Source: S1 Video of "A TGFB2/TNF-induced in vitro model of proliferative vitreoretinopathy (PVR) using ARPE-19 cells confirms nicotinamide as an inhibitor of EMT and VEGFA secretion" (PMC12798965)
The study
The authors use ARPE-19 cells, a human retinal pigment epithelial line, as a culture model of proliferative vitreoretinopathy, a scarring disease of the retina. They expose confluent cells to the cytokines TGFB2 and TNF, alone or combined (the combination is called "TNT"), and study cell shape, movement, matrix proteins and contractility.

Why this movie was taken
It is live imaging comparing untreated and TNT-treated layers. Left panel: control medium. Right panel: TNT (10 ng/mL TGFB2 + 5 ng/mL TNF). Both were confluent cultures in a 24-well format, kept in their condition for 3 days before filming began. Phase contrast only, no fluorescent marker shown; 4x objective, 37 °C, 5% CO2. The clock in each panel counts from the start of filming, from 0:00:00 to 30:30:00 in the usable frames; the caption instead states one image every 20 min over 72 h, so the exact interval is unsure. Scale bar 1000 µm.

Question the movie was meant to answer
How do the shape, arrangement and behaviour of the cells in each layer develop over time, and do the control and TNT-treated cultures differ?

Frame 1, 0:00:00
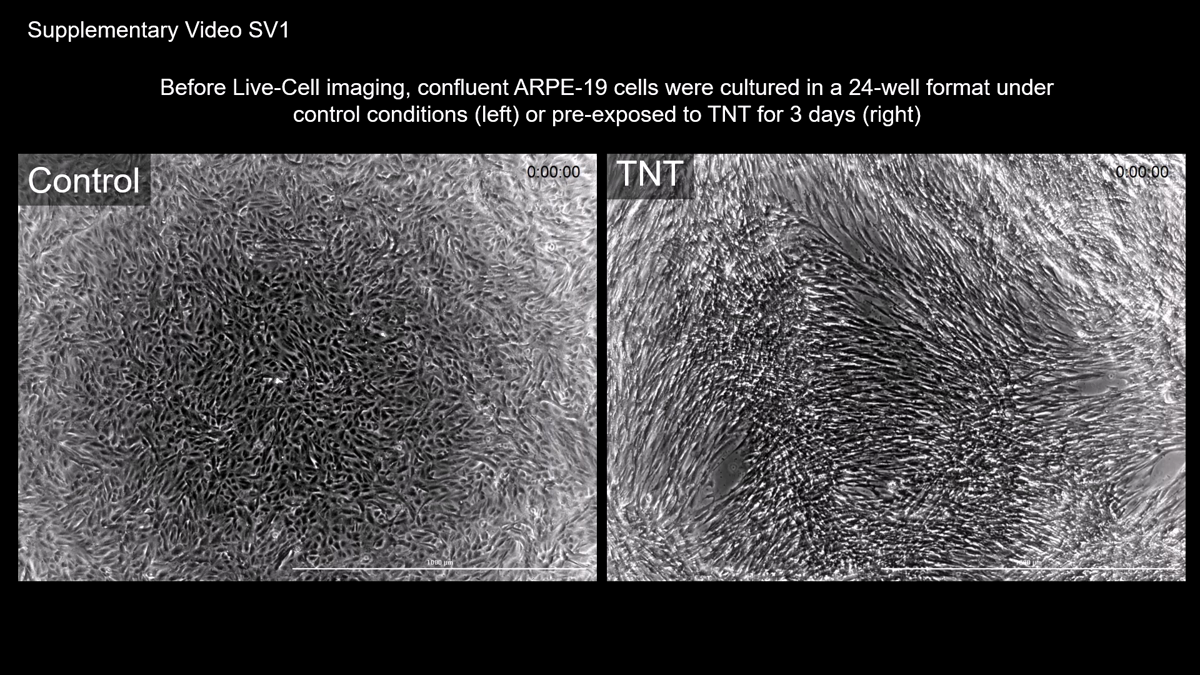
Retinal pigment epithelial cells normally form a quiet, one-cell-thick sheet behind the photoreceptors, held together by cadherin junctions, braced by cortical actomyosin and anchored to a basement membrane. In proliferative vitreoretinopathy they lose that order, become fibroblast-like, lay down matrix and pull on the retina. TGFB2 is known to drive this mesenchymal shift through SMAD signalling, raising contractile and matrix proteins, and TNF can reinforce it through NF-κB. The movie asks how layers with and without both cytokines behave afterwards.

After three days the two layers already differ. The control cells cover the dish continuously as short, modestly elongated cells that share a direction only with near neighbours, typical of ARPE-19 cells that have not matured into cobblestones. The TNT cells are longer and spindle-shaped, and they line up in streams spanning many cell lengths that turn and converge. Their strong phase contrast suggests thicker, more raised bodies, probably rounded up under tension or piled on one another. Several smooth patches between streams are either bare substrate or very thinly spread cells; contractile cells pulling the sheet apart could produce them, but so could cell loss. One frame cannot show movement or force, so active contraction remains a guess.

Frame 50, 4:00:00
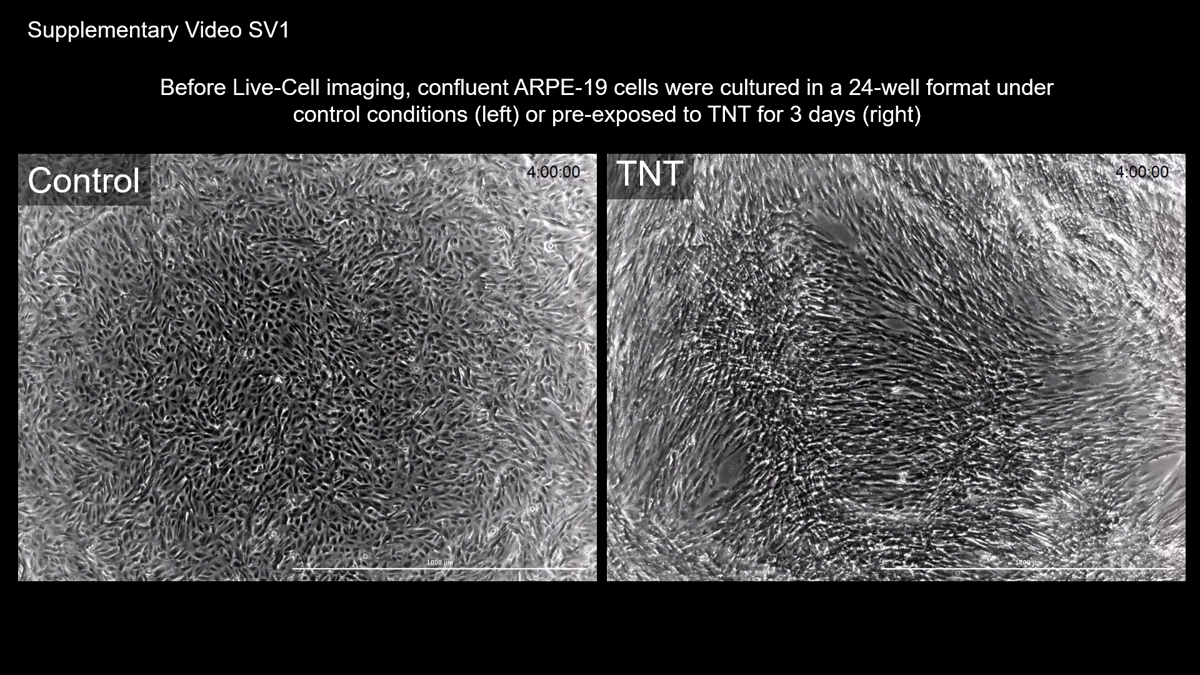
The TNT layer remodels over these four hours while the control layer mostly jostles in place. Among the TNT cells, the long streams keep their overall course, but the smooth patches between them change. One near the right margin loses its sharp outline as elongated cells and thin processes extend over it, the patch at the lower left persists, and a new smooth area gradually emerges among stretched cells near the top. Gaps that close in one place while another opens suggest cells redistributing and pulling on neighbours, rather than cell loss alone. Actomyosin tension along the streams is a likely cause, though crawling could do the same and force is not measured here.

Control cells make small changes in shape and neighbour alignment, yet the sheet stays continuous and recognisable groups barely shift. That fits a crowded, nearly jammed monolayer whose junctions and density restrict long-range movement.

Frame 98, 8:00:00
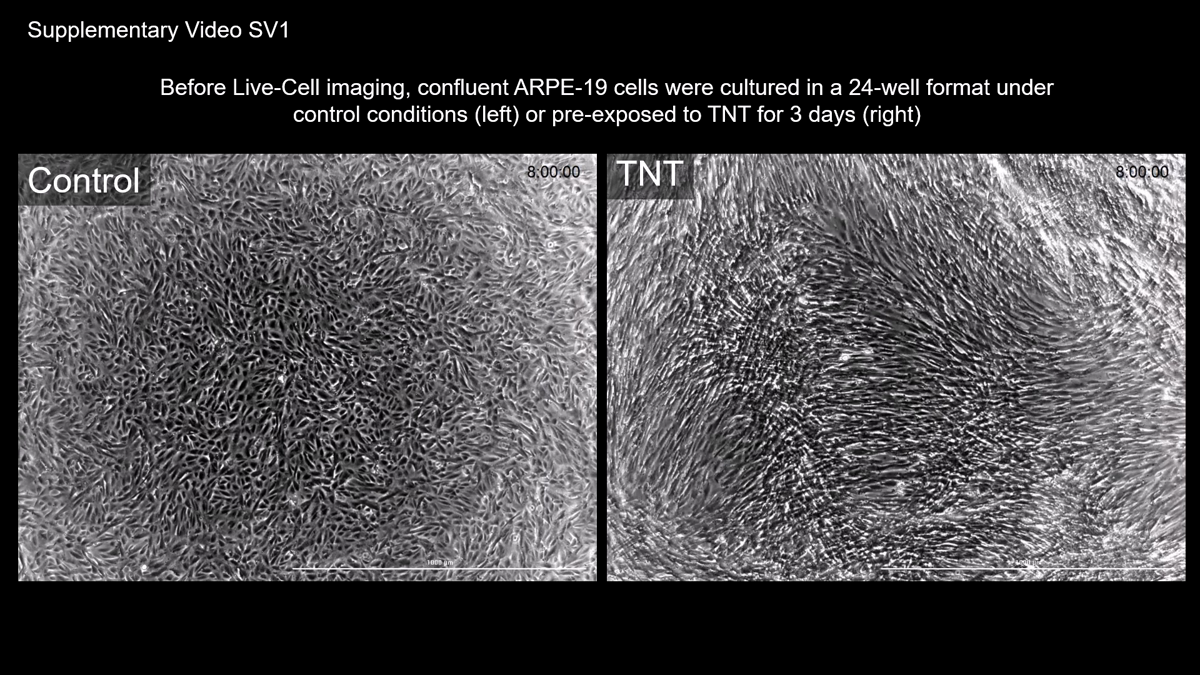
The TNT layer now closes its gaps faster than it opens them. The patches at the top and lower left narrow over several hours and are covered by elongated cells at 8:00. A smaller opening inside the central stream is distinct by about 5:15, then shrinks and disappears as well. Neighbouring spindle cells take over these spaces roughly along the local stream direction, so the pattern of converging streams survives. This suggests motile, mesenchymal-like cells that probably crawl and spread into free space, guided by contact with aligned neighbours. Thin cells already covering the patches could instead have thickened or been overgrown.

The earlier idea that tension is pulling the sheet apart is weakened for this interval: any pulling is outpaced by refilling, and the layer shows no net retraction.

The control cells again only adjust shape and position locally within a continuous sheet, consistent with crowding limiting their movement.

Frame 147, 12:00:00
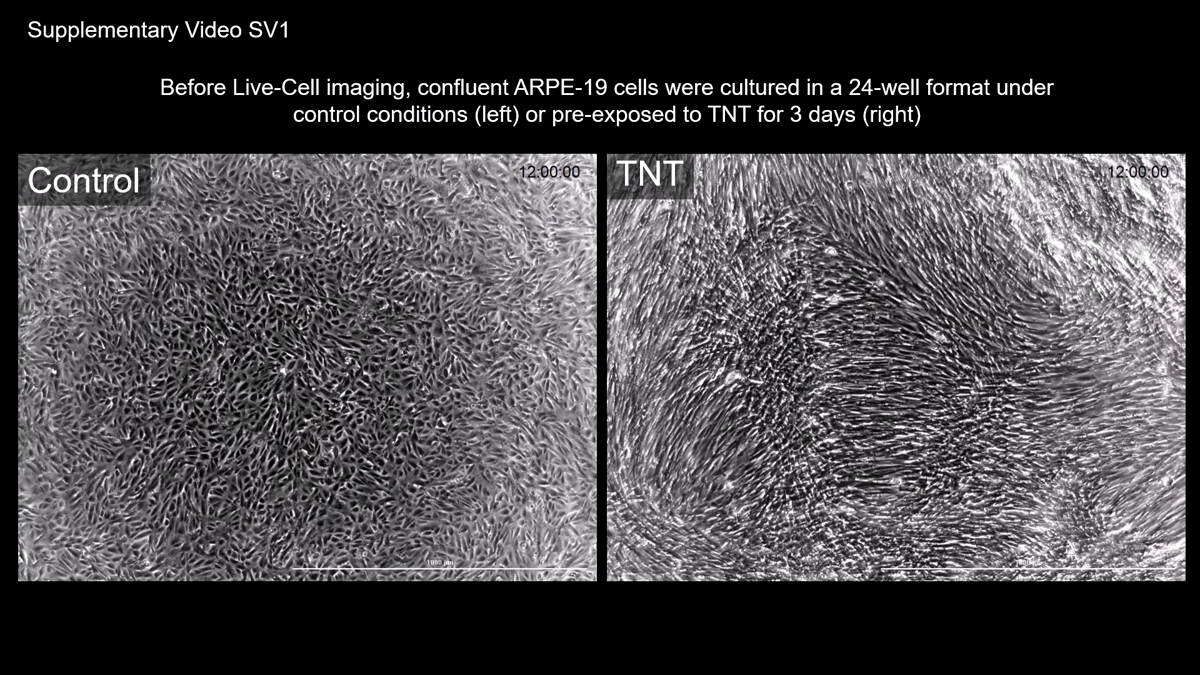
The TNT layer has filled its gaps and now reorganises locally, gaining alignment in some places and losing it in another. No large opening reappears, and spindle cells in the central stream lie in slightly straighter, more continuous parallel rows by 12:00, though cell alignment across the whole layer is almost unchanged. This suits elongated cells that crawl and steer by contact with their neighbours; shared tension or aligned matrix could also help, but neither is visible here. Beside the central stream, cells keep a cross-hatched texture, probably because differently oriented cells overlap where streams meet. Where the oblique stream runs toward the right margin, cells turn out of their common direction and begin to curve around one spot, the start of a whorl.

Compact, bright cells appear at scattered sites in the stream. Several come and go within roughly an hour, which fits mitotic rounding, though no division can be resolved and dying cells would look similar. One near the lower edge of the stream persists throughout, more like a dead or detached cell.

The control sheet stays continuous with only local rearrangement, so lasting, long-range order still distinguishes the TNT culture.

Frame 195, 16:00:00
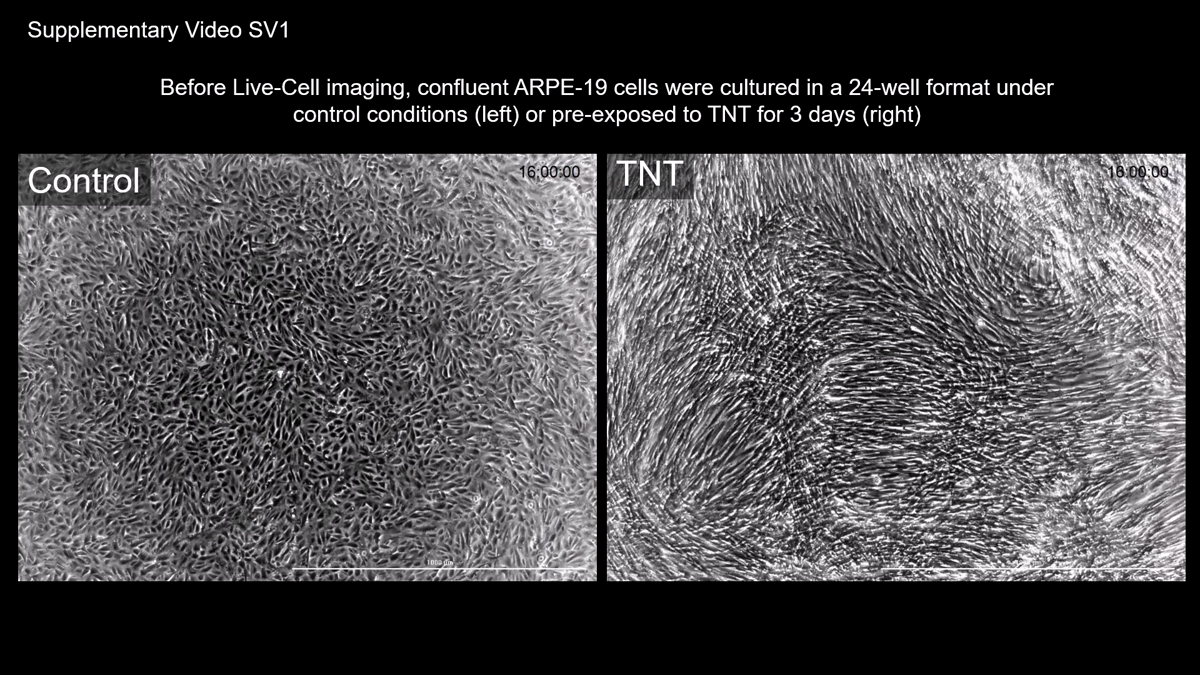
The TNT cells now bend separate streams into more continuous curves, mainly across the cross-hatched zone. Spindle cells on the far side of that zone form clearer parallel rows that turn through its middle into the central stream, so the sharp conflict in direction there softens; the join between central and oblique streams was already smooth and hardly changes. Elongated cells that align by contact would be expected to smooth out turns in this way. Toward the right margin the opposite happens: by 14:00 to 16:00 cells curl tightly around a core, making the whorl distinct and leaving a point where no common direction is possible.

The rest of the meeting zone keeps its lattice-like texture, which favours cells or layers lying across one another over a brief collision; cultured myoblasts are known to stack into such crossed layers (PMC10019763). Along its border, a curved bright ridge becomes distinct by about 14:00 and lasts to 16:00, probably where cells pile up or thicken; shared tension might help to gather them, but the layer does not retract. The compact cell low in the central stream stays nearly in place throughout, strengthening the dead-or-detached reading.

The control cells make only local adjustments within an intact sheet and gain no long-range order.

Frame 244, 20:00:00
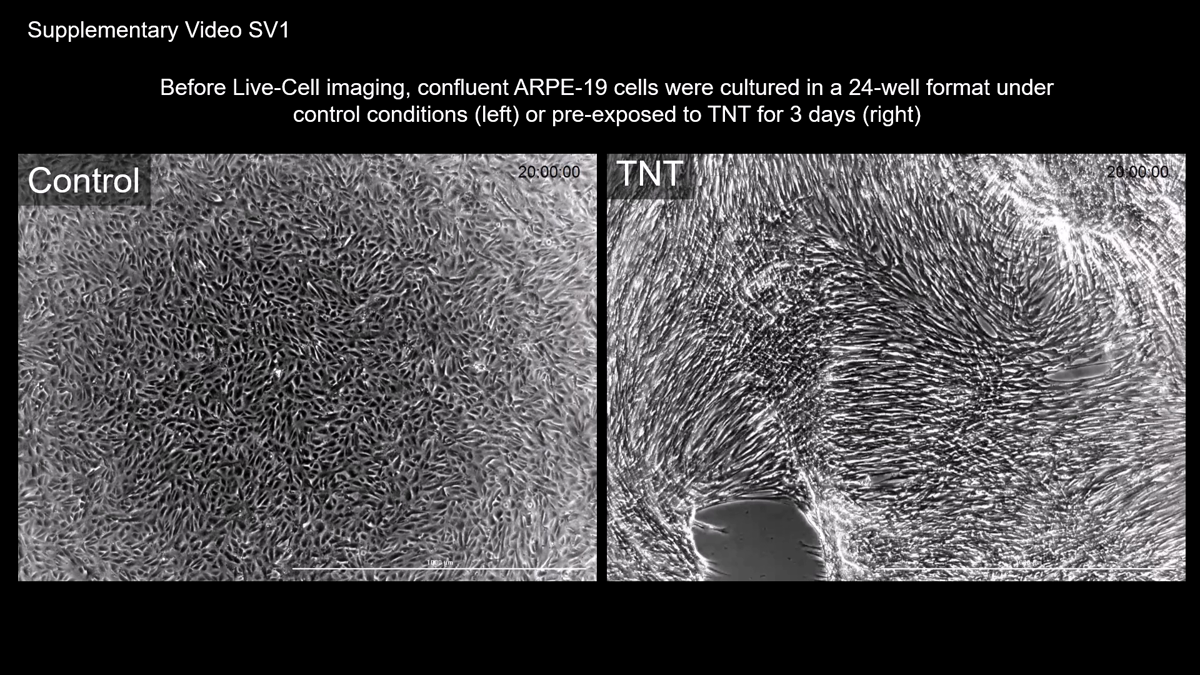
The TNT layer has torn, turning slow crowding and realignment into abrupt retraction. Cells beyond the oblique stream gather into bright ridges from about 18:00 to 18:30, and these are dense and fold-like by 19:15. At 19:15 cells still cover the lower end of the zone where streams meet; by 19:30 a smooth gap about 300 µm wide has opened there, it enlarges again by 19:45 and then nearly stops. It is cut by the edge of the field, so the break may have started out of view. Cells bunch along its border, and a few strands still project into it. The gap is far smoother than the earlier patches between streams, so it is probably bare substrate, whereas most of those were probably covered by very thin cells.

Such a wide gap within one 15-minute step is much too fast for crawling or gradual cell death, and points to recoil of a sheet already under tension. Actomyosin pulling through linked cells and matrix probably built that load until adhesion failed, perhaps where misaligned streams meet.

This revises my earlier doubts about tension: refilling had masked it. Control cells remain an intact sheet with only local adjustments, arguing against a general culture disturbance.

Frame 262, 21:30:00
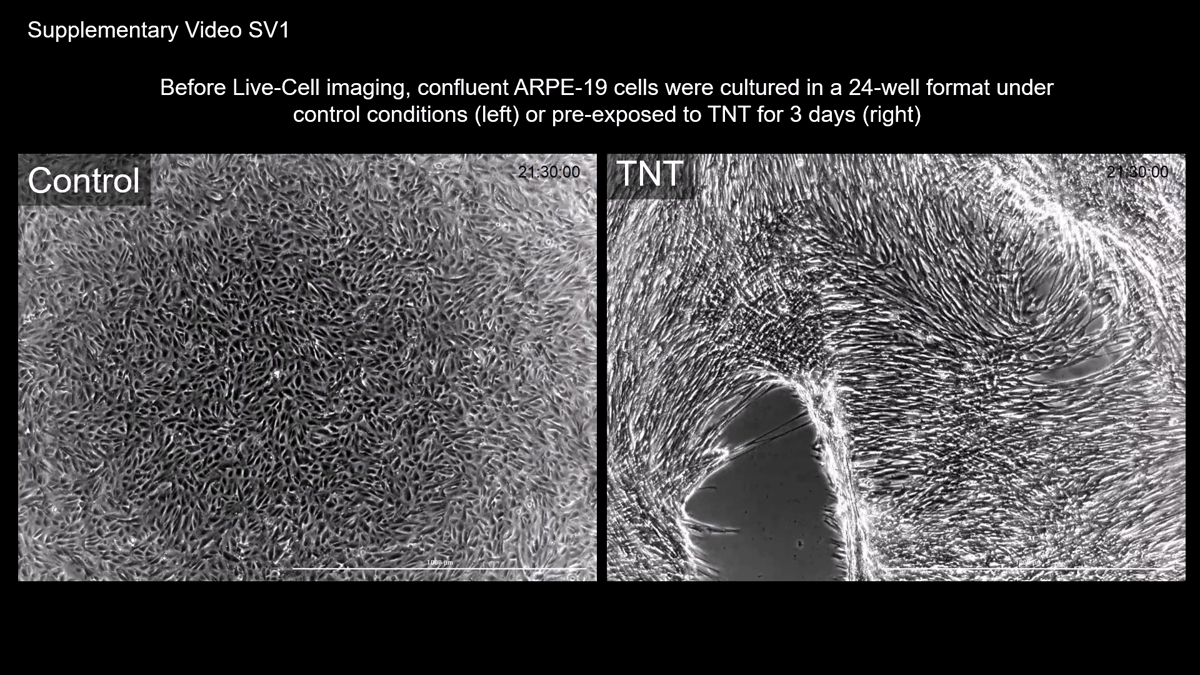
The TNT tear spreads in jumps, as expected when a sheet under tension fails wherever its attachments or cell-cell links reach their limit. Its edge barely moves until 20:15, then advances roughly a quarter of a millimetre by 20:30 and pauses. It runs up the border between the central stream and the differently oriented cells beside it, supporting my guess that misaligned junctions are weak points.

A second failure follows within the stretched band of cells spanning the gap's upper end. A slit appears there by about 21:00 and widens by 21:15, leaving a few thin, straight strands, probably elongated cells and possibly matrix, that still bridge the gap at 21:30. Detached cells have meanwhile compacted into a thick ridge along the central stream, which itself keeps its order and so probably remains anchored.

Near the right margin, cells curve into a clearer whorl around small openings. The control sheet remains intact, with no visible retraction.

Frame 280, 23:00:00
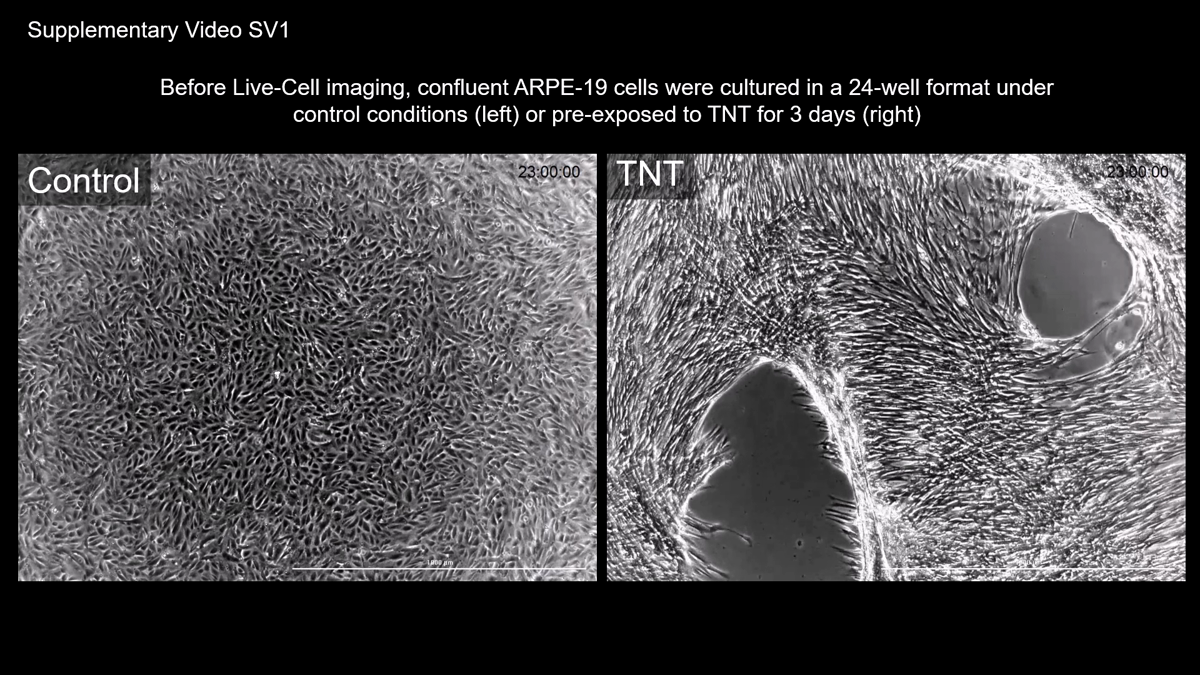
The TNT layer fails at a second site, the core of the whorl near the right margin, where cells had already stretched thin around small openings. A slit there becomes clear by about 22:15 and is a smooth-rimmed oval by 22:30. Between 22:45 and 23:00 the hole roughly doubles in width to nearly 400 µm, apparently because the band of cells separating it from its neighbour snaps. Slow growth followed by a jump fits load shifting onto fewer bridging cells until they give way. The near-circular shape and compacted rim suggest pull from all sides, whereas the first tear followed a border between streams.

At that first tear, the last bridging strands are lost by 22:30 and the upper end rounds off, but the edge advances little, so much local tension has probably been released. Spindle-like processes now project from the ridge into the gap; they could be cells starting to respread or retraction fibres left behind.

The control sheet stays intact.

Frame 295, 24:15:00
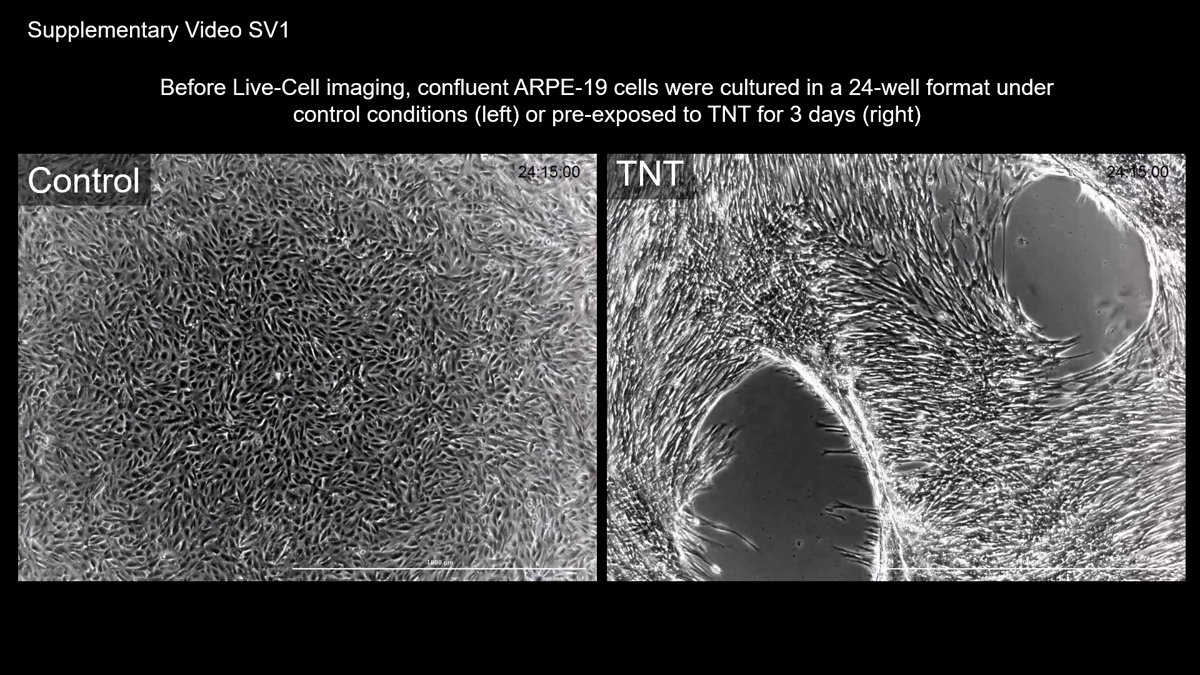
The TNT layer's second hole grows by losing its next internal support. After merging with its first neighbour, it was still separated from a smaller, crescent-shaped opening by a thin stretched band; that band snaps by 23:15, and the two openings merge. The hole then lengthens, mostly by 23:45, to about 500 by 700 µm and slows. This burst and slowdown fits elastic recoil, with load passing to the surrounding rim. Cut ends of the band remain as spindle cells pointing into the gap. On the side facing the oblique stream, long thin cells arch along the rim while small spaces open between cells behind it, so strain probably reaches into the neighbouring sheet.

At the first tear, the ridge along the central stream shifts back slightly, leaving longer thin processes whose tips barely advance. This favours retraction fibres or still-anchored cells over respreading.

The control sheet remains intact, with only local adjustments.

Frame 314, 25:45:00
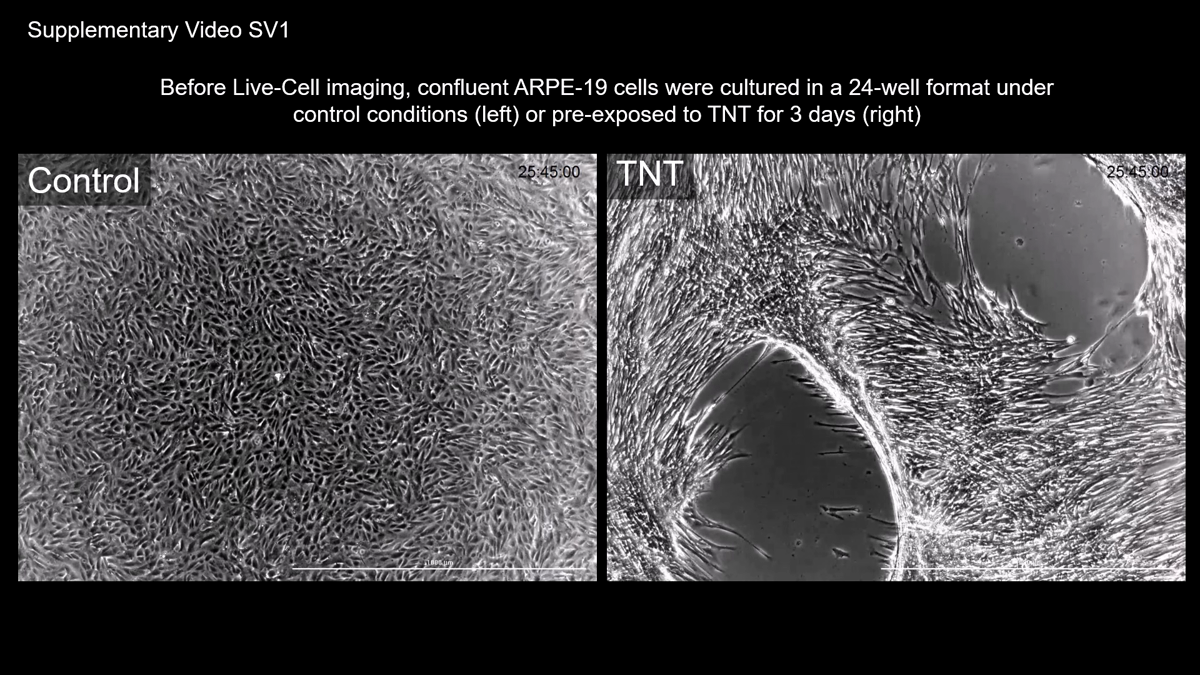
The TNT layer keeps failing stepwise, and its strained rims now split into strands. Around the second hole, the rim facing the oblique stream holds until 25:00, then jumps outward by roughly 100 µm by 25:15, and the hole now runs past the top of the field. By 25:45 satellite gaps have widened behind this rim and at the hole's lower end, leaving thin bridges of stretched cells, possibly with matrix. This supports my guess that strain had reached the neighbouring sheet, as if each break passes load to the next cells.

At the first tear, a strand peels from the upper rim around 25:00, while the ridge along the central stream retreats slowly, by several tens of micrometres. It leaves spindle-shaped cells isolated in the gap, once joined to the ridge and now barely moving. These favour cells still gripping the substrate over retraction fibres or respreading, and suggest that cell-cell links failed there before cell-substrate adhesion.

The control sheet remains intact.

